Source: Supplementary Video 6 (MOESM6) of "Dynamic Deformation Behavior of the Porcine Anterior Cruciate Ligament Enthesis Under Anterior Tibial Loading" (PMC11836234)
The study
The authors load dissected pig knees (6-month-old animals) with a six-axis robot, recording the motion of the intact joint. They then remove part of the bone with its attached fibres to expose a section through the ACL attachment site (enthesis), parallel to the fibres, and film it while the robot replays that motion.

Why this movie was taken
It is one of the enlarged digital-microscope views of ligament fibres meeting bone at full knee extension, as anterior tibial force rises from 0 to 200 N. From the file order it is probably the femoral enthesis of the posterolateral bundle, but no label confirms the bundle or the bone. Colours are natural tissue colours under reflected light, with no stain or fluorescent marker. Single panel; no clock or scale bar visible. Playback is about 5 times real speed.

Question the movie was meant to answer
How do the ligament fibres, and their orientation relative to the ligament-bone boundary, behave near and away from that boundary as load increases?

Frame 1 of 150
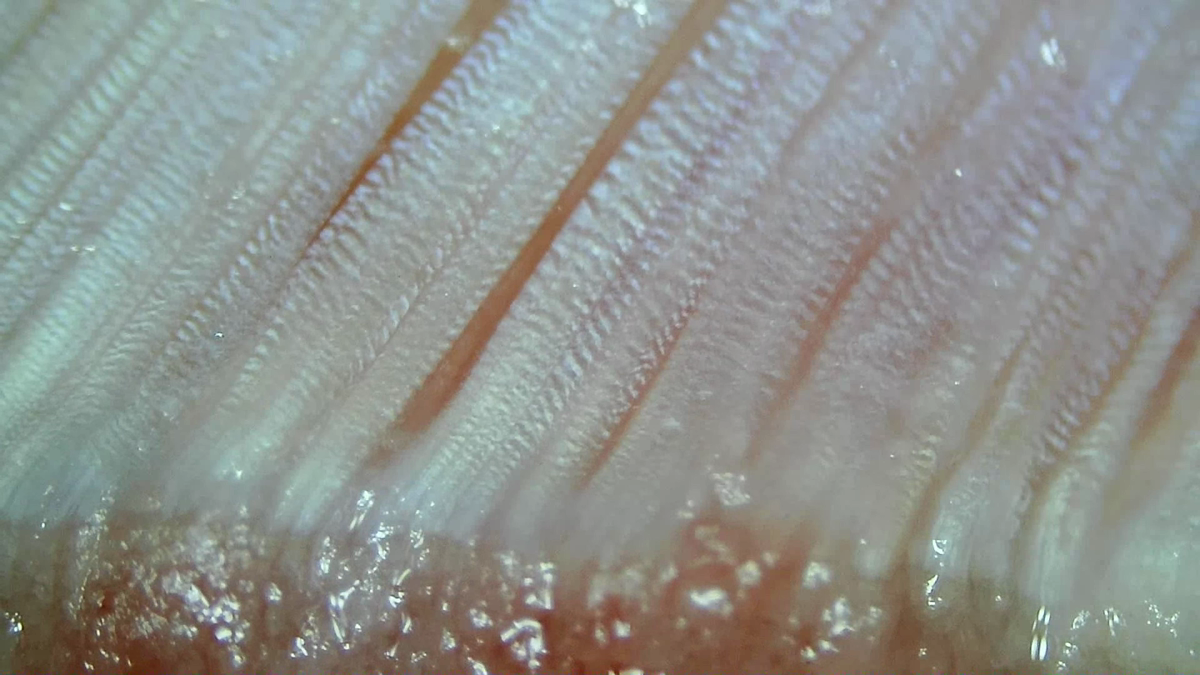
The ACL is anchoring here through what is probably a fibrocartilaginous enthesis: collagen fascicles descend obliquely onto bone, whose cut, blood-tinged surface lies along the lower edge. In such entheses generally, aligned type I collagen made by ligament fibroblasts passes into uncalcified fibrocartilage, then across a tidemark into calcified fibrocartilage interlocked with bone. This gradient spreads stress between a compliant cord and a stiff solid. The smoother, more translucent band just above the bone fits the uncalcified fibrocartilage, although nothing stains it.

The ligament now looks slack or barely loaded. Fine, regular cross-banding along most fascicles is collagen crimp, the waviness that pulls straight at low force and gives ligaments their compliant "toe" region. Crimp fades toward the bone, and several fascicles steepen there, meeting the boundary closer to perpendicular than they run in the midsubstance; this bend is clearest at the far right. Darker clefts between fascicles are probably looser interfascicular tissue, which could let neighbours slide, or gaps opened by the dissection.

As the robot replays the intact knee's motion under anterior tibial force, the test is whether the fascicles uncrimp and rotate together, or whether the attachment zone holds its angle while the fibres farther away turn, concentrating bending near the bone.

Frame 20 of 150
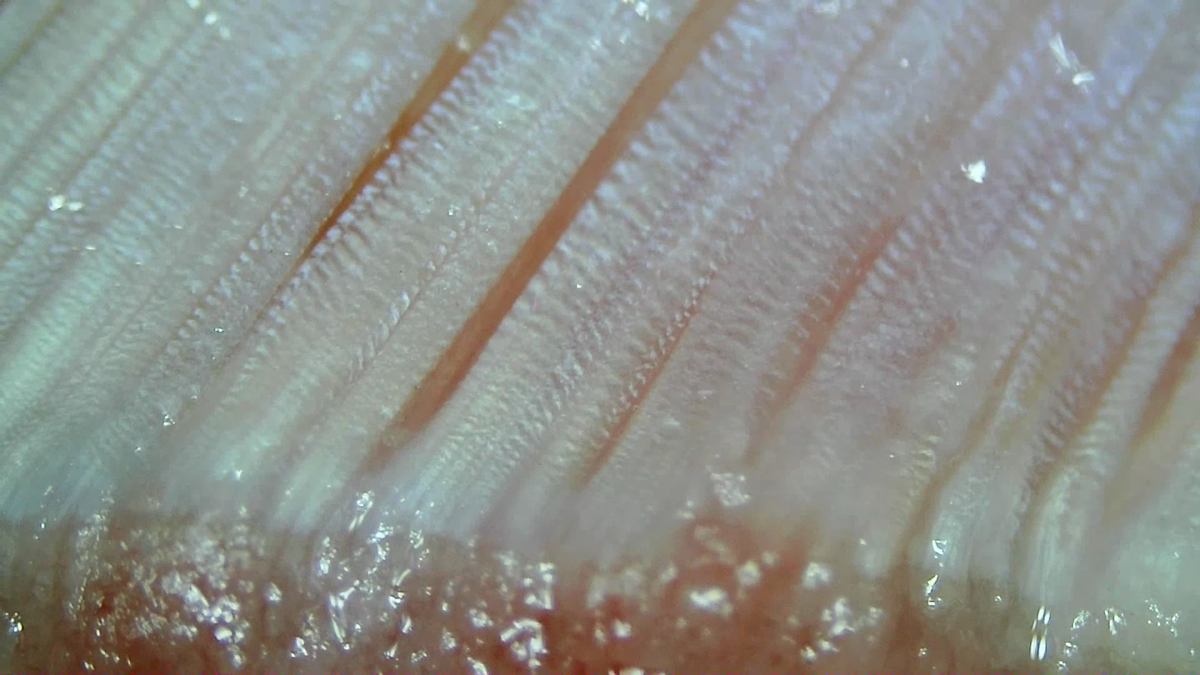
The ligament is still near its slack, low-force state but has begun to take up load. Crimp banding persists along nearly all the fascicles, yet it is already fading, by roughly a tenth in some and almost half in the strips beside the large central cleft. The fading is gradual and the tissue stays in focus, so early uncrimping is likely, although a small tilt of the wet surface could add to it.

The bone and the fascicle ends entering it hold still. Farther from bone, the fascicles toward the right lean toward the boundary by just under one degree, while those near the roots do not move. The left cleft opens slightly, its dark gap reaching a little closer to bone, and the central cleft widens a little away from bone, so neighbouring fascicles are starting to part.

This fits the start of a toe region, where the robot's early motion is probably absorbed by slack and crimp before much tension reaches the attachment.

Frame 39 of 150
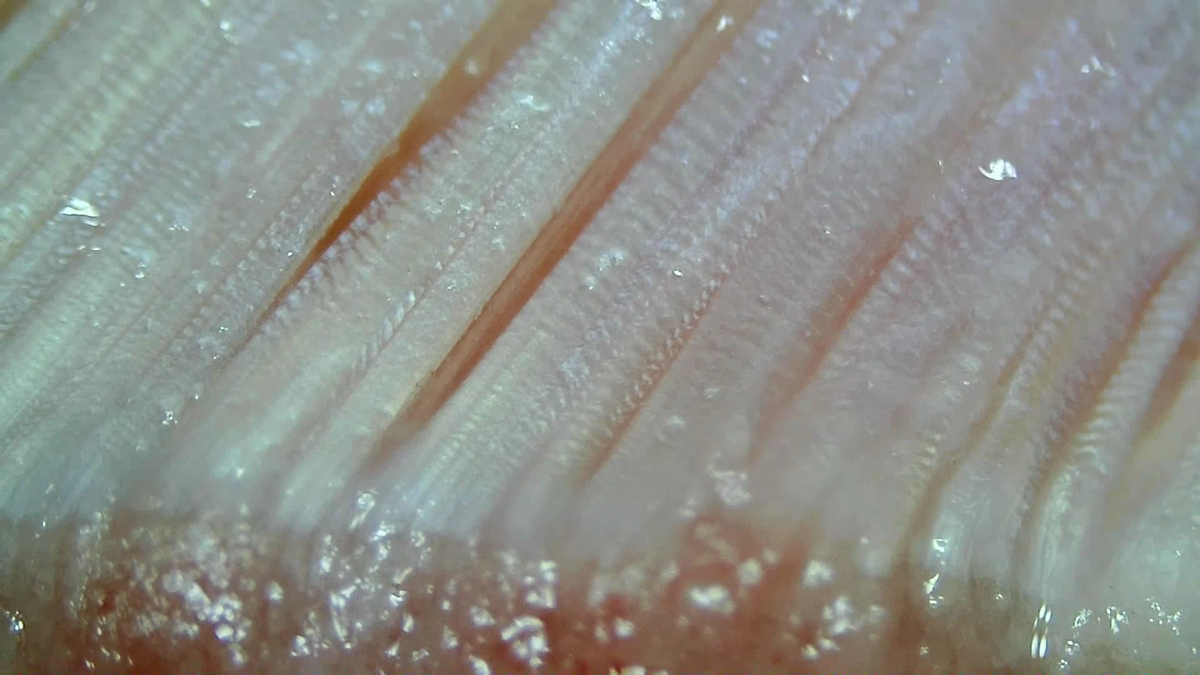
The ligament is leaving its slack state: fascicles straighten and turn more quickly, while their anchorage stays put. Crimp has faded progressively in the fascicles flanking the central cleft, most clearly on the side farther from the left cleft, but it remains distinct along the left cleft's margin and near the far-right insertion. Recruitment therefore looks uneven, probably because fascicles differ in slack and line of pull. New surface glints mean altered wetness or tilt may exaggerate the fading.

Away from bone, the fascicles have now leaned about two to three and a half degrees closer to the boundary, most toward the right, whereas the bone and the fibre roots barely move. The turning must therefore be taken up as bending or shear near the attachment, as a compliant fibrocartilage zone would allow.

Both main clefts widen away from bone, and fine strands become visible within the central one. Neighbouring fascicles are thus not moving as one block; looser tissue between them probably permits this, although dissection may have weakened it.

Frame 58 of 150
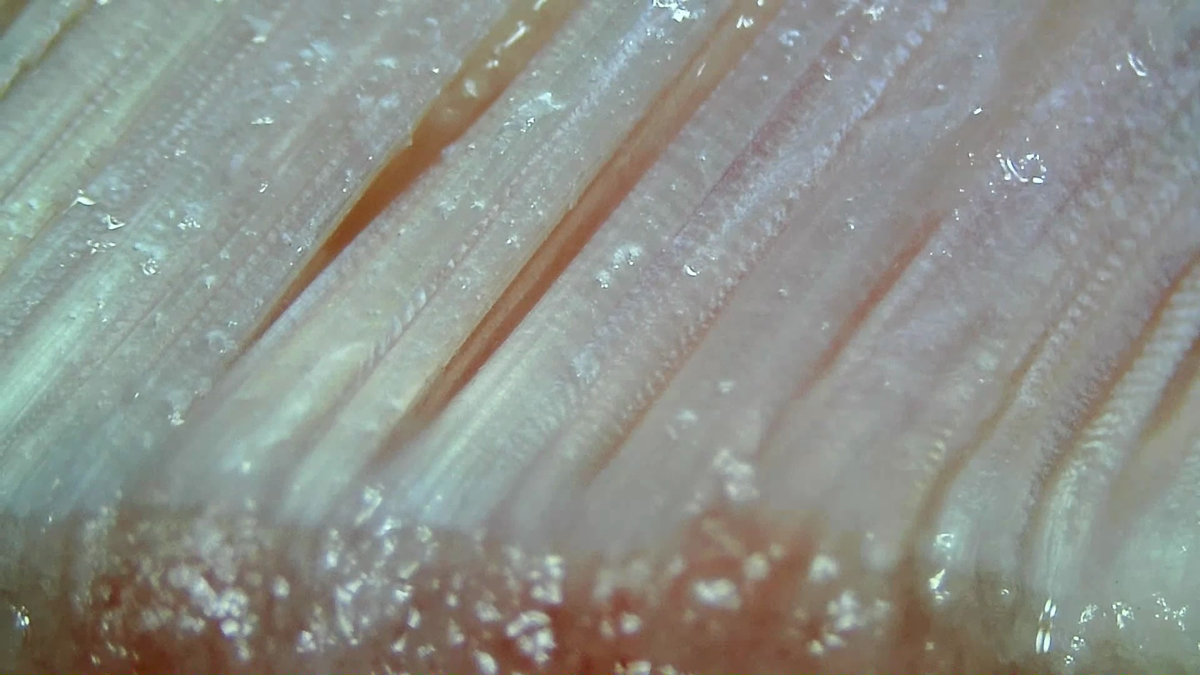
More of the ligament is probably coming under tension, as its collagen is pulled straight fascicle by fascicle. The left cleft's far margin, which had kept its crimp, has lost most of its cross-banding. Fascicles farther left and the one bordering the central cleft near bone now show smoother lengthwise streaks, as expected of straightened collagen. Crimp remains clear in the far-right fascicles near their insertion, so recruitment is still uneven; part of the fading could come from surface tilt.

The fascicles continue to lean gradually toward the boundary. Their displacement grows with distance from bone, while the bone and fibre roots hardly move, supporting the view that rotation is absorbed in a short transition zone beside the attachment.

Fascicles toward the right shift farther than those at the far left, and the left cleft keeps widening between them. The loose interfascicular tissue, possibly weakened by dissection, therefore lets neighbours move by different amounts. No fibre tearing is visible.

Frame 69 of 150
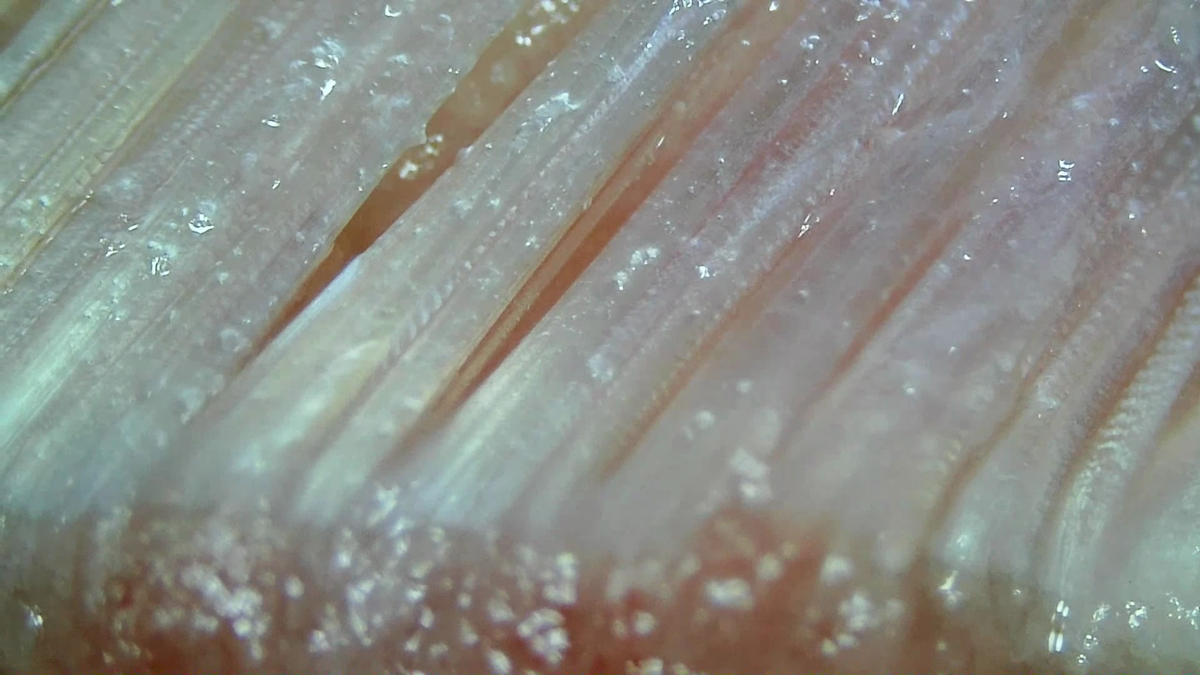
More fascicles straighten, so they are probably being recruited into tension as the ligament moves further through its toe region. Crimp has faded along the fascicle margin to the right of the central cleft, where regular banding was still clear, and lengthwise streaks now dominate the far-left fascicles. Some fascicles remain wavy: the narrow strip between the two main clefts and the far-right fascicles near their insertion keep their banding, though surface tilt may affect how sharply it shows.

The bone itself now drifts slightly sideways, so part of the fascicle movement is shared. After allowing for that drift, the fascicles away from bone, especially toward the right, still travel farther than their roots. This keeps the bending or shear close to the attachment.

Fascicles continue to part as the left cleft widens, a slit opens along the newly straightened margin, and strands in the central cleft become more distinct. These strands are probably interfascicular tissue being drawn out; the separation could be exaggerated by the dissection, which removed lateral support. The fibre roots remain attached.

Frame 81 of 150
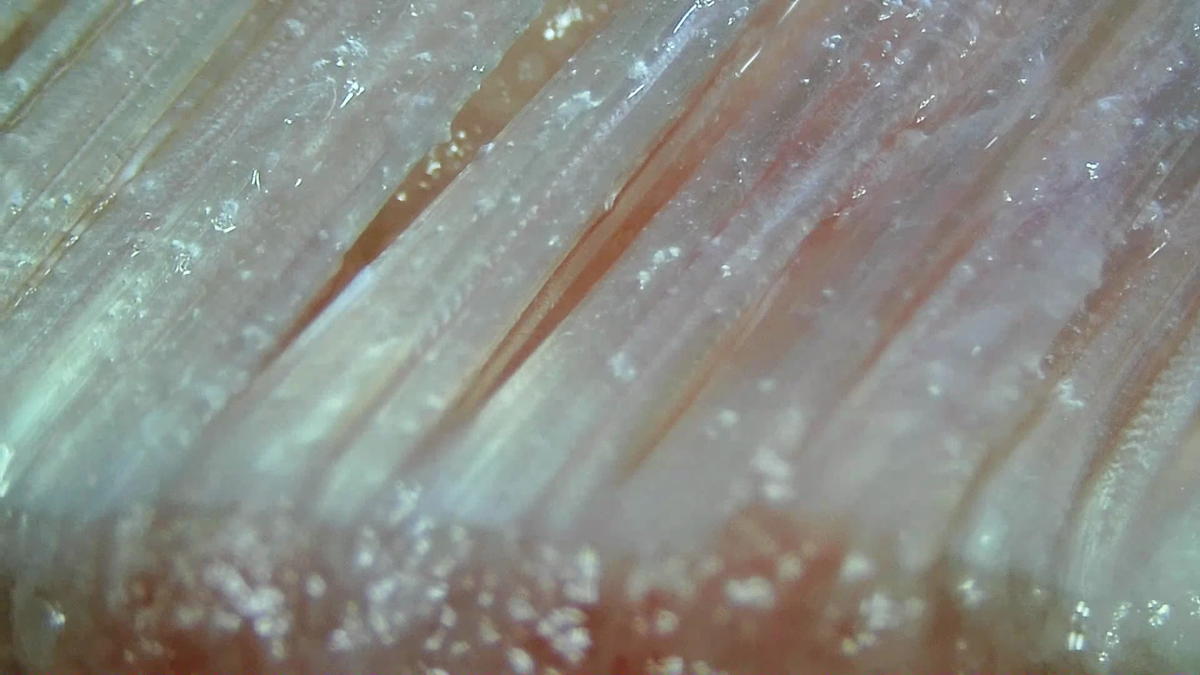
The ligament is still straightening its collagen, but the attachment now moves mostly as a unit. The bone drifts sideways by nearly as much as the fascicles, so the relative turning left after subtracting that drift is small. Rotation against bone has probably slowed, and bending near the attachment gains little here. The shared drift could be bone motion or movement of the whole specimen under the microscope.

Crimp fades further in the narrow strip between the two main clefts, one of the last wavy areas, so these fascicles are probably now being recruited. Banding persists but softens in the far-right fascicles near their insertion; slight defocus could contribute.

The left cleft no longer clearly widens. Instead, the slit right of the central cleft opens more, with fine tissue drawn across it, and an edge emerges beside the far-right fascicles. Separation has thus shifted to other fascicle borders, probably through loose or dissection-weakened tissue. The fibre roots remain attached.

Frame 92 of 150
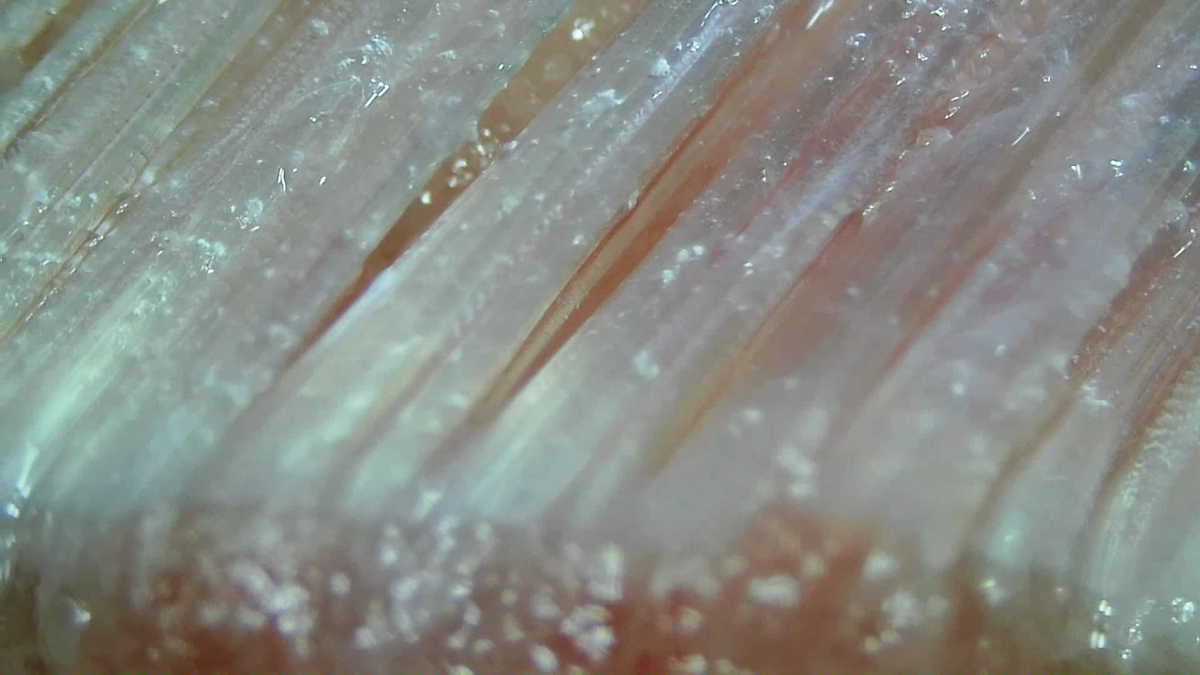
The ligament and its bone moved together over this interval, with almost no further turning of fascicles at the attachment. Bone landmarks, fibre roots and fascicles farther out all shift steadily by nearly the same amount, so the earlier lag between roots and midsubstance has not visibly grown. This strengthens the view that rotation at the boundary has slowed. Tension may still be rising, because straightened collagen is stiff and can carry more force with little visible change in shape, but the movie does not measure force. The shared travel could be bone motion replayed by the robot or movement of the whole specimen.

The central cleft keeps its width, with strands still crossing it. The left cleft narrows very slightly because the fascicles on its left edge travel a little farther than those on its right, so the parting of neighbours there has stopped and may be reversing. Beside the slit right of the central cleft, redder tissue shows more widely although the fascicles flanking it keep their spacing, so this is probably exposure or thinning of surface tissue. Faint crimp persists in the far-right fascicles near their insertion; its slight further softening is within what wetness or focus could produce. No root detaches.

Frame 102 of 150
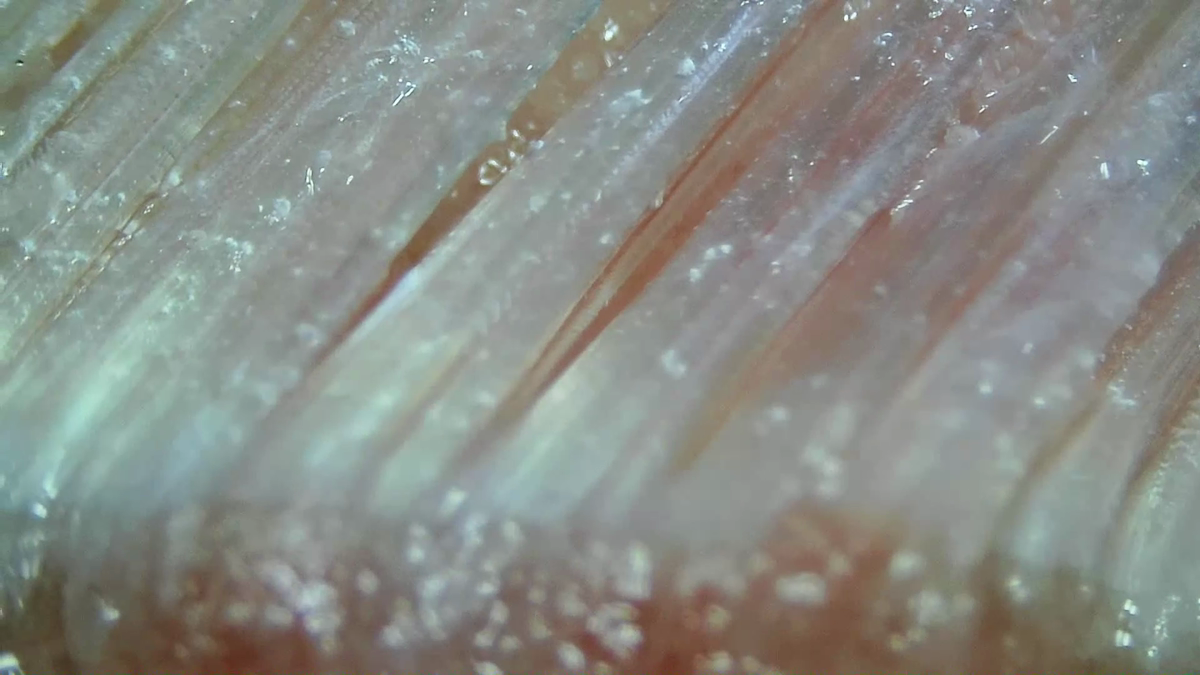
The enthesis is again carried along almost as one piece, with no clear new turning of most fascicles against bone. Bone landmarks, fibre roots and fascicles away from bone travel the same way by nearly equal amounts. The attachment zone is therefore close to the angle it reached earlier. Straightened collagen could still be gaining tension at this nearly fixed shape, or the robot may simply be carrying bone and ligament together; the frames cannot separate these.

The exception is the group of fascicles left of the left cleft, which keeps gaining slightly on its neighbour, so that cleft narrows a little more while the central one stays open with its strands continuous. The left-hand fascicles may be turning later than the rest, although the bone is losing focus, so a change in depth could add to the effect. Bright glints in the left cleft gather briefly into a ring, which fits an open, fluid-wetted gap, perhaps made or enlarged by dissection. Residual crimp persists near the far-right insertion, which is leaving view, and no root detaches.

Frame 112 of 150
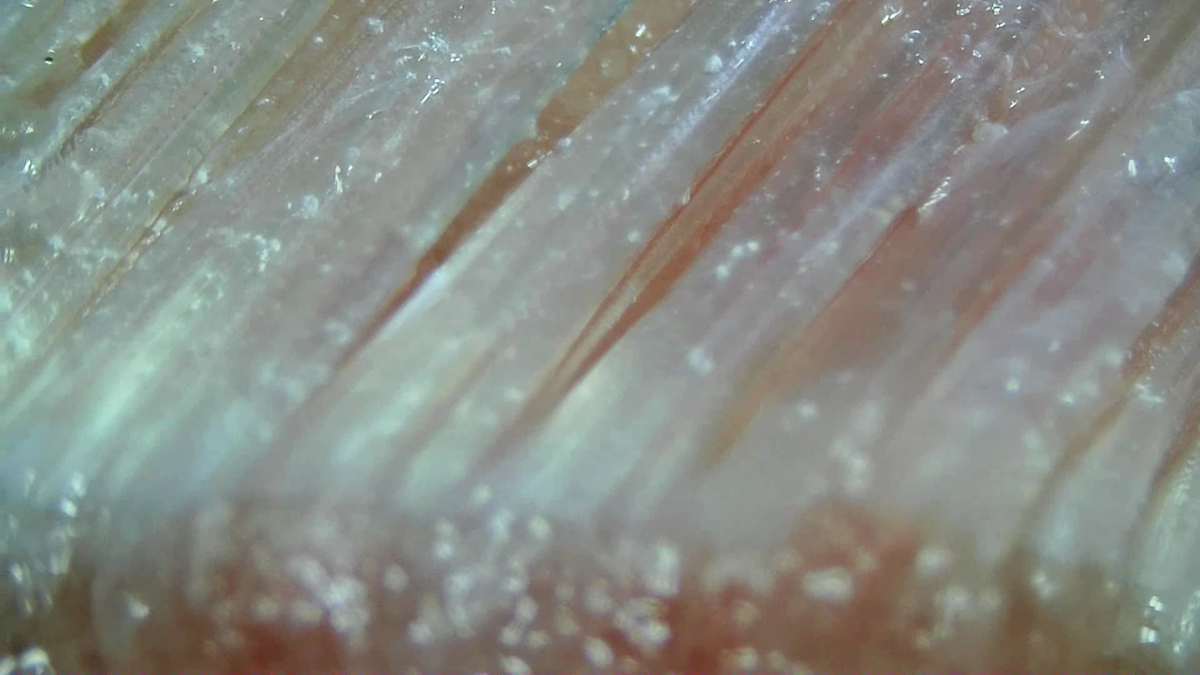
The ligament and its bone keep travelling as one piece, so most of the attachment is still holding the fibre angle it reached earlier. Bone landmarks, fibre roots and fascicles right of the left cleft all shift the same way by nearly equal amounts, leaving no clear turning or stretch between them. If tension is still rising, the straightened collagen and bent transition zone are probably carrying it with deformation too small to see here; equally, the robot may just be moving the two together.

Only the fascicles left of the left cleft travel slightly farther, and that cleft narrows again. This fits slow, late turning of the left-hand group, or an apparent shift as the surface changes depth.

Recruitment is not visibly advancing. A faint row of bands, probably residual crimp, persists in the fascicle strip between the two main clefts, so straightening there remains incomplete; much of the surface is now soft in focus.

The ring of glints in the left cleft shrinks to a small streak. Reflections change with tilt and with the fluid surface, so this says little about parting of the fascicles. The central cleft's strands stay intact and no root detaches.

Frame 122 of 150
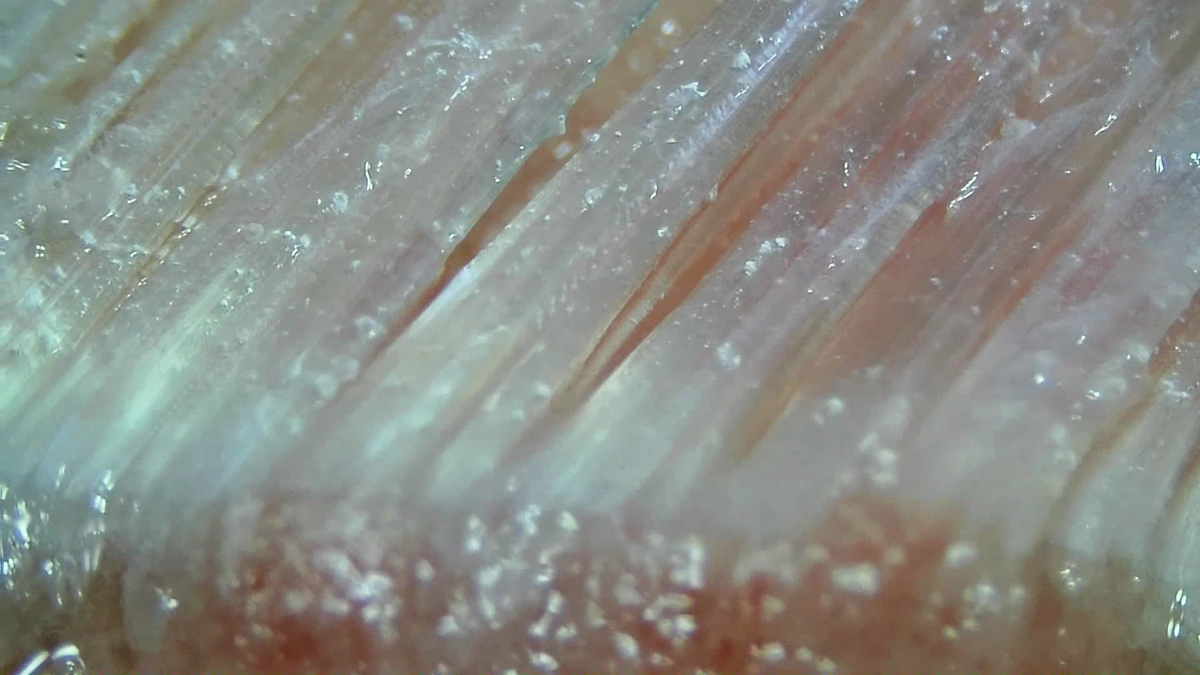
The ligament and bone are still travelling together, and most of the attachment keeps its bent shape with no clear new turning or stretch. Bone landmarks and fascicles between and right of the main clefts shift the same way by nearly equal amounts. Any tension still building must therefore be held by the straightened collagen and the bent transition zone with little visible deformation, although shared robot motion alone would look the same.

Focus sharpens late in the interval, which tests the earlier readings. Lengthwise streaks stand out in most fascicles, while the strong, regular crimp seen at the start does not broadly return. This supports real straightening rather than blur alone, though faint residual waviness could be hidden among surface glints.

The left cleft is narrower again, because the fascicles on its left have continued to move toward its right edge, which stays nearly fixed relative to bone. The left-hand group is thus probably still turning slightly after the rest has stopped; a small part of the shift comes with the refocusing. The central cleft's strands remain continuous, and no fibre root pulls away.

